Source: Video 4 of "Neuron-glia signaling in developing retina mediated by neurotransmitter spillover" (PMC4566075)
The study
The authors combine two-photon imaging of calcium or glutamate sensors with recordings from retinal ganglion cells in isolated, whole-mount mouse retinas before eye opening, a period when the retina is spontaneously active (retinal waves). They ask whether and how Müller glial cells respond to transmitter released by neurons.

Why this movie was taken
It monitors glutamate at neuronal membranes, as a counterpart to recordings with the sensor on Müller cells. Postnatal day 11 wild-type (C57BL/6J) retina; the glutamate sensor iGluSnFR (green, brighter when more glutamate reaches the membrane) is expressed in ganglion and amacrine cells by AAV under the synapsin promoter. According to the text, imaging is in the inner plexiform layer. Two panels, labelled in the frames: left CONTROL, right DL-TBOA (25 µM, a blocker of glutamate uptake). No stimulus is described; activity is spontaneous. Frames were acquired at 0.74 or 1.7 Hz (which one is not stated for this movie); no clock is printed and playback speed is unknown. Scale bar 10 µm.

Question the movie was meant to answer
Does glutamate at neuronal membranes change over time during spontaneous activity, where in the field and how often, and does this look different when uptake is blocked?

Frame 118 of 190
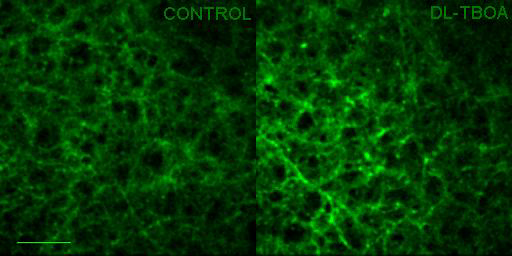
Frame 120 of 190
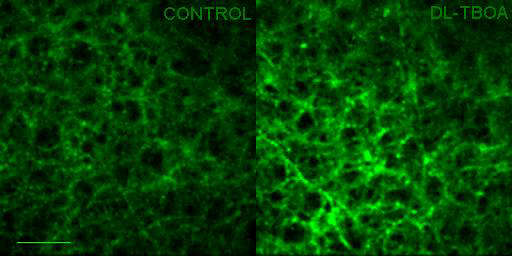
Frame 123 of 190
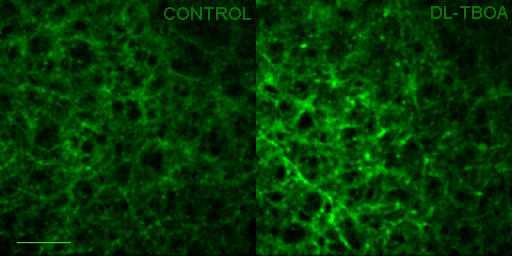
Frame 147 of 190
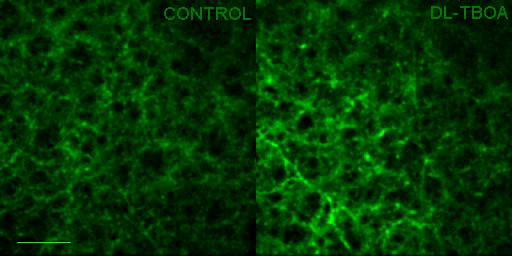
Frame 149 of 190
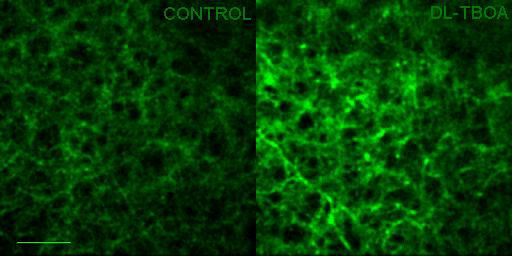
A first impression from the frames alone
Central neuropil responds two to four frames after its surround in three separate events. Seen: at 103-105 the far side, lower border and upper edge brighten first and the centre brightens at 106-109. At 137-138 the far side rises, then the centre at 139-141. At 178-180 the upper edge and far side rise, then the central and lower neuropil at 182-183, and the centre is still bright at 184. Early and late neurites lie on the same scan lines, so line-by-line scanning does not produce this lag. The notes treat each case as wave direction, recovery or spill, but the repetition suggests a stable order. Established: in glutamatergic waves at this age, ON bipolar and ganglion cells fire before OFF cells. Inference: a tilted plane could cut an early sublamina at the sides and a late one in the centre. Slow glutamate seepage into the centre is the main alternative. Against a fixed order, a lower central focus leads at 96-99, and centre and far side rise together at 119-120.

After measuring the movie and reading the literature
Late central glutamate flash, but no fixed order
In one film of young mouse retina with glutamate uptake blocked, the centre lit at the same time as the far side in 8 of 14 bursts and later in 6, the three reported late flashes were in different places, and one central patch also flashed on its own, so a stable 'surround first, centre later' sequence is not supported, though a weaker bias towards a late centre remains.

The first reader saw central neuropil brighten after its surround in three events and suggested a stable order, perhaps from a tilted plane cutting early and late sublaminae. The decisive tests, a layer marker or depth stack and a second field, do not exist here, so cause is untested.

A late centre is clear in 1 of the 3 events. At 104 the far side and borders brighten; five frames later, with the far side at baseline, a compact patch left of centre reaches +0.42. Frames carry roughly a three-frame average, so the 1-2 frame lag at 138-140 is marginal. At 183 the far side re-brightens with the centre: a second event.

A fixed order is not supported. Of 14 far-side peaks the centre is synchronous in 8, later in 6 and earlier in 0. That last count speaks against me: all non-zero lags have one sign, and a late bias, perhaps from waves entering at the right, remains possible. In the control panel both waves with a central response show zero lag. The three 'centres' are not one place: maps at 140 and 183 do not match 109.

The 109 patch instead recurs. It peaks with a quiet far side at six times, and five share its place after local brightness is removed (r 0.36-0.52 against 109, p at most 0.002, for 11, 21, 48 and 71; 77 is weaker and displaced), while waves do not. At 11 the left side rises too. These events follow broad waves within six frames in 2 of 6, as chance predicts; six events have little power.

Sublaminae fit poorly: ON leads OFF by 0.8-1 s and TBOA is reported to synchronise their input (PMC4861735), but a small offset would be near the resolution limit. Passive seepage is unlikely, since the surrounding rings decline as the patch rises; a source out of the plane cannot be excluded.

Figure 4A seems to plot this recording (read by eye, with inconsistent time scales). It shows a very small participation bar and no clear ganglion-cell current near 109. Figure 5A, the same sensor at P9, adds no spatial order. The paper plots partial events without giving their place.

I conclude, at 0.65, that these are separate glutamate episodes of varied extent. Variable-extent waves from clusters of bipolar terminals, facilitated by TBOA, are known in zebrafish (PMC5025778). What is left is one recurring patch about 12 µm wide, in one drifting field, five firm events, cell type unknown.

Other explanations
1. Tilted plane with an early (ON) sublamina at the sides and a late (OFF) one in the centre. For: ON before OFF is established (PMC4861735); 6 of 6 non-zero lags are centre-later. Against: 8 of 14 at zero lag; three different places; patch alone at 21 and 48; reported ON/OFF offset 0.8-1 s against about 2.9-6.8 s for 5 frames at the two stated rates; TBOA reported to synchronise ON and OFF input. With 0.59-1.35 s frames and averaging, a true 0.8-1 s offset would be near the resolution limit, so zero lags do not exclude a small one. No layer test. Probability 0.1.

2. Slow seepage into the centre. For: uptake blocked; patch ramps for 5-6 frames. Against: rings around the patch peak at 104-105 (0.17, 0.26, 0.40, 0.11) and are at 0.07-0.15 at 108-109 while the patch reaches 0.42; events at 21 and 48 lack a preceding surround peak. A source above or below the plane is not excluded. Probability 0.07.

3. Scan timing, averaging or focus drift. For: all present. Against: 109 is compact in x and y and 5 frames late. About 0.05 for 109; about 0.5 for 138.

4. Wave-triggered local after-discharge. For: 71 follows 67 and 109 follows 104 by 4-5 frames. Against: 2 of 6 within 6 frames, no more than chance, but six events cannot rule it out. Probability 0.13.

5. Wave direction: fronts mostly entering from the right or edges would give small positive lags. For: all non-zero lags positive; right-side entry at 119 and 137. Against: does not give a 5-frame gap with an unlit ring. Compatible with the main reading for the 1-frame lags.

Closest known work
Nearest opened: PMC5025778 (passages), zebrafish: glutamatergic waves start from a cluster of bipolar terminals, travel 21-514 µm, are facilitated by DL-TBOA, and are seen with iGluSnFR in the IPL. Same: variable-extent episodes from local groups under TBOA. Left as new: only that one 12 µm place in mouse P11 neuropil recurs without a far-side event (5 of 6 events, one field).

PMC4566075 (source, opened): same recording; partial-ROI events plotted, place not given.
PMC4861735 (review, passages): ON before OFF by 0.8-1 s; TBOA synchronises excitatory input. Same wave type; shorter lag. It cites Akrouh and Kerschensteiner 2013 and Kerschensteiner and Wong 2008, not opened.
PMC8806189 (passages): TBOA raises wave frequency; glial focus, no lag.
PMC7759856 (passages): starburst depolarisations with initial and delayed peaks at P9; not spatial.
PMC2807181 (Blankenship 2009): not in the open collection.

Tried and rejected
Undoing the three-frame average gave no sharper lags. Horizontal bands as spatial structure: rejected, they follow scan lines. Local brightness as the sole cause of the recurring patch: rejected after regression, although part of the raw match was brightness. Wave-triggering of patch events: not detected, 2 of 6 against 1.5 by chance. Video 5 as a centre/surround test: unusable. Checks failed on syntax and gave no results. Searches for local release spots in mouse inner plexiform layer found none, limited to titles and abstracts of open papers.

